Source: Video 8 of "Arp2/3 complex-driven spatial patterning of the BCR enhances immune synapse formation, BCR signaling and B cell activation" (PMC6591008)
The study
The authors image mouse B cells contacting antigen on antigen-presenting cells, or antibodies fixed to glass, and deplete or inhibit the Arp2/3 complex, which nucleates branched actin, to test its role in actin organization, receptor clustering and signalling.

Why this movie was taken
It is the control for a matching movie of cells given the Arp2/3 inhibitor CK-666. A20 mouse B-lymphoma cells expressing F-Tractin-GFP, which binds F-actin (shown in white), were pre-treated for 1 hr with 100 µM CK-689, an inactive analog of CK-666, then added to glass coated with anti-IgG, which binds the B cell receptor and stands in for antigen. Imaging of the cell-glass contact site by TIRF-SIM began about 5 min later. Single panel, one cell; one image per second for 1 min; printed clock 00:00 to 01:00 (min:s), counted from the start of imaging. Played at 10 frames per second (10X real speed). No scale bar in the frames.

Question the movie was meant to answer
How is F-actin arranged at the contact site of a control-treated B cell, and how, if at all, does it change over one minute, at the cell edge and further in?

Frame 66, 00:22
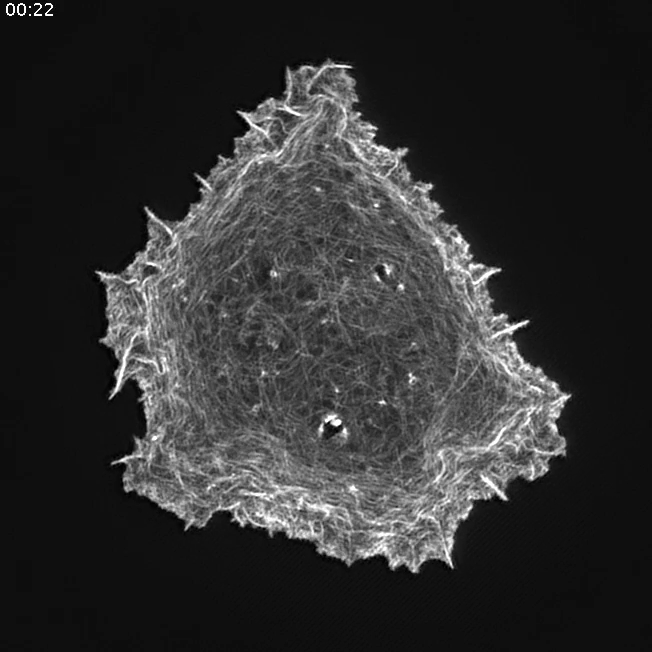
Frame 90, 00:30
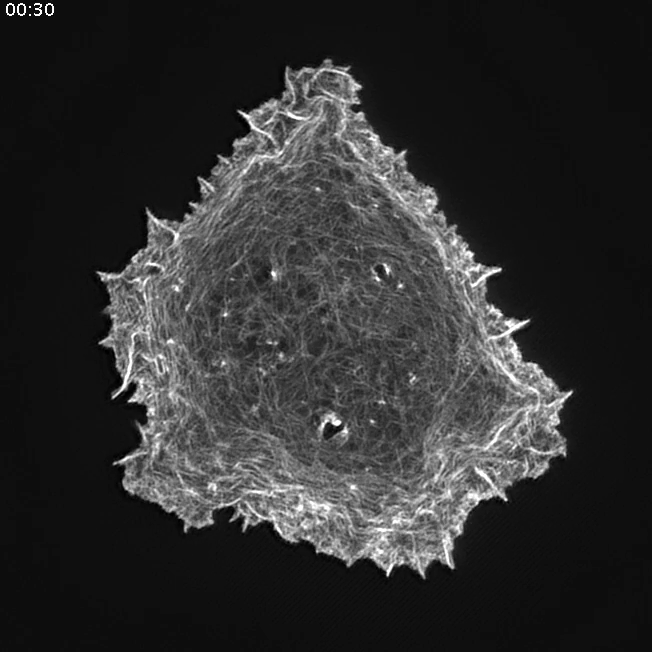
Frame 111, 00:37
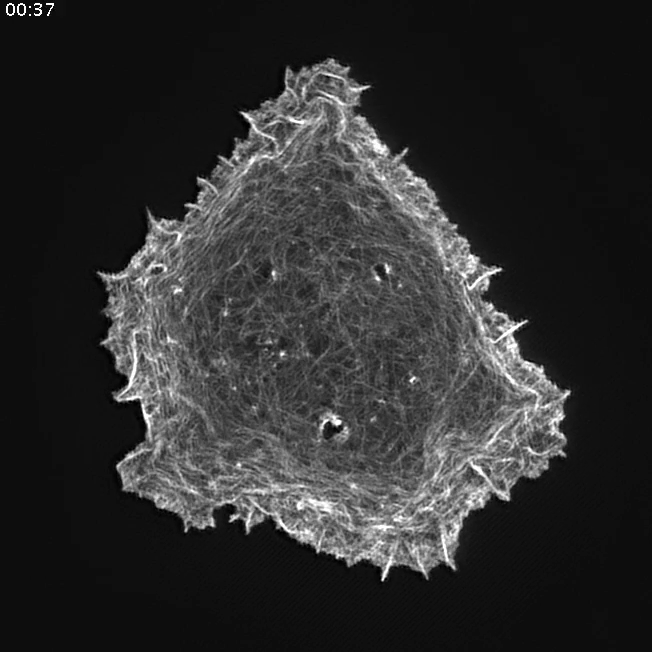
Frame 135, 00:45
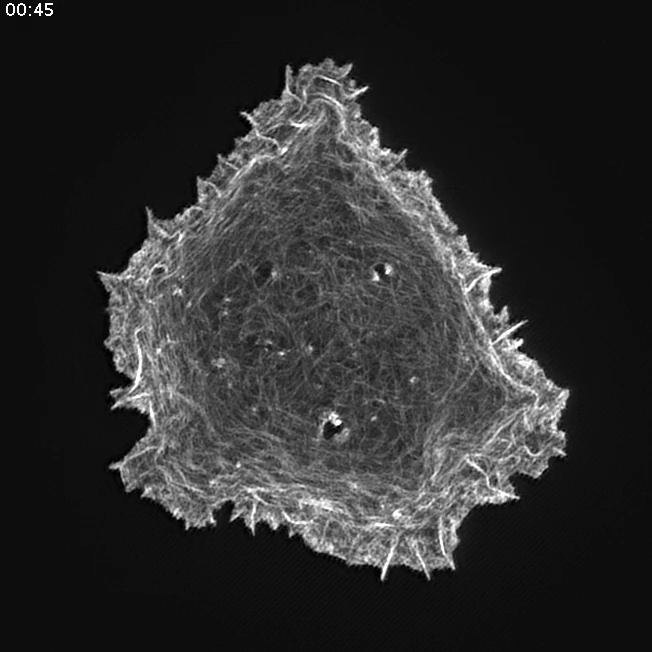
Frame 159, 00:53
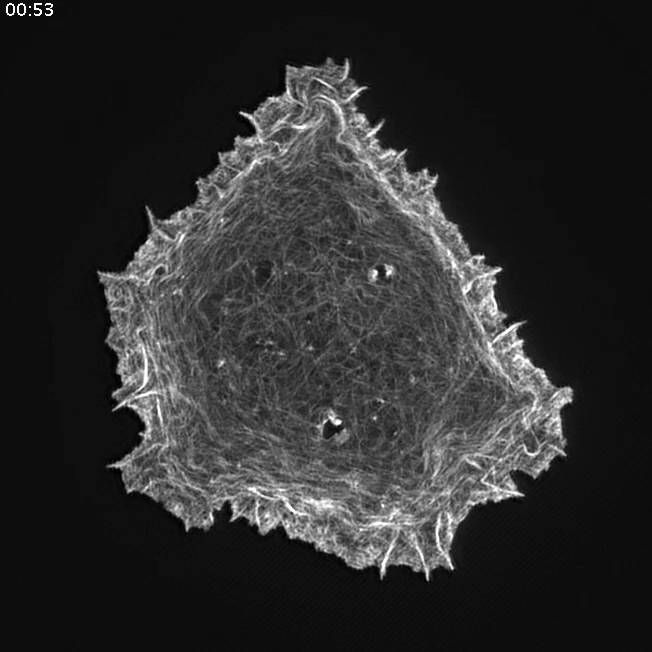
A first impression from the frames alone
A long straight edge bundle appears across the concavity within about one second. Seen: at 00:34 a blurred, raised projection and a short spike occupy the concavity; at 00:36 a bright straight line borders the indentation and both corners are blunter. Later it stays straight while meshwork grows outside it. Inference: a preformed bundle dropped into the TIRF field, or a slack one was suddenly pulled taut. Growth from nothing over that length in a second is unlikely. The straightness between two corners resembles an edge bundle under tension over a non-adherent gap, which is known in other adherent cells. Abrupt landing would mean part of the contact edge is built from actin assembled off the surface.

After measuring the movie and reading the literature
A thin spike flips and becomes cell edge
In one spreading B cell, a thin actin spike that had grown for about 15 seconds beside a notch in the cell's outline, with a blurred, dim tip, jumped within one second into a sharp straight line along the edge, then moved inward while new actin mesh formed outside it.

Not tested: height, membrane, adhesion and tension. With those limits, the event is real, but its history differs from the first reader's account.

The movie contains 61 separate images, each shown about three times, and the change falls between 35 s and 36 s. That step holds the movie's largest local gain of covered area (77 px) and largest local loss (69 px), side by side and without drift; by depth of gain it is not the largest.

What precedes it explains it. From about 20 s a spike grows from the lower flank of the notch, its base sharp and its tip blurred and dim; by 35 s it is nearly as long as the later line. At 36 s the blurred tip is gone and a straight line runs from the same base to the upper lobe. The base keeps its place within 2 px and its brightness, while the upper half is at least twice as bright as the former tip. One object swinging across the notch is the simplest reading (about 0.85). That it also came down from above is an inference from blur and dimness (about 0.65). Two measurements weaken it: the tip patch was fading before the jump, and total local light only returned to its 30 s level. A sweep in the plane of the glass remains possible.

The first reader's preformed bundle is therefore supported. Sudden tightening of a cable is not, because the far end was free beforehand. Actin assembled off the surface applies at most to the outer half.

Afterwards the bundle drifts inward at about 1.8 um/min, somewhat below the paper's 2.5 um/min, while mesh forms outside it.

Elsewhere in this cell, a faint patch at the bottom edge sharpens into a spike and lies down over about 10 s, the apex spike swings over without dimming, and a right-edge case is ambiguous. So one-second bridging was seen once here. In Video 3, one of six candidates viewed repeats it: a spike grows across a bay for about 8 s and is edge in the next image, 2 s later. Video 9 has no paired step, but that cell is smaller and single, so no Arp2/3 dependence is claimed.

The source paper says filopodia are retracted or engulfed by new lamellipodia; the figures opened do not show this notch. Laterally moving filopodia that become arcs are published in melanoma cells, and edge spikes contiguous with arcs in B cells. What remains new is the fast bridging of a notch, in one event in each of two cells: modest interest.

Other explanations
1. Sweep in the plane of the glass, tip only motion-blurred before (about 0.2). For: similar lengths before and after (about 30 and 35 px); the apex spike swings without dimming; light total only recovers. Against: tip dim for at least 6 seconds while the base is sharp.
2. Spike fuses with the tongue of the upper lobe, which supplies the upper half (about 0.08; may contribute). For: tongue within about 10 px. Against: one straight object with a dark spot behind it.
3. A slack cable pulled taut as sole cause (about 0.03). For: straight to 0.7 px. Against: the far end is free before. Tension after contact is untested.
4. New polymerisation within 1 s (about 0.02). Against: it needs about 0.75 um in a second, and the spike disappears in the same step.
5. Reconstruction, drift or splice artefact (about 0.02). Against: shifts below 0.2 px; the line persists to the end and flows.

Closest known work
Nearest opened: PMC2910478 (passages). In B16F1 cells filopodia move laterally, merge, acquire myosin II and become actin arcs. Same: a spike turns edge-parallel and joins inner bundles. Differs: minutes, no dim tip or one-second bridging of a notch, melanoma cells.
PMC6591008 (source, opened passages): filopodia engulfed by new lamellipodia in the same cell type; no bridging step.
PMC9142150 (opened passages): primary and A20 B cells by TIRF-SIM; edge spikes contiguous with linear filaments that become mDia1 arcs; no bridging in the passages read.
PMC7296148 (opened passages): lateral bundle drift and collision explained by flow. PMC4167701 (opened, only reference list returned).
PMC8960877 (abstract opening in search only): filopodia twist, buckle and explore 3D space.
PMC2290848, Nemethova 2008 (not in the open collection; known here only by title and by its citation in PMC2910478).
Left as new: only the fast bridging of a notch by a spike in B cells, clear in one event in each of two cells.

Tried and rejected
Drift and splices. Growth from nothing in a second: base and shaft pre-exist. Net light rise as proof of landing: withdrawn, because the box only recovers its 30 s level. Dark spot as trapped notch: uncertain, since that pixel was already dimming within the tongue. The area detector was unspecific in Video 3 (2644 pairs), so only 6 candidates were judged by eye. Video 9 as evidence of Arp2/3 dependence: rejected (one smaller cell; its frame-to-frame relative change inside the cell is not lower, 0.111 against 0.088, so that measure does not show it static and is probably noise). Ridge fits at 40 and 46 s have outliers (maximum 5.8 and 19.4 px), so straightness is quoted from 36-38 s.

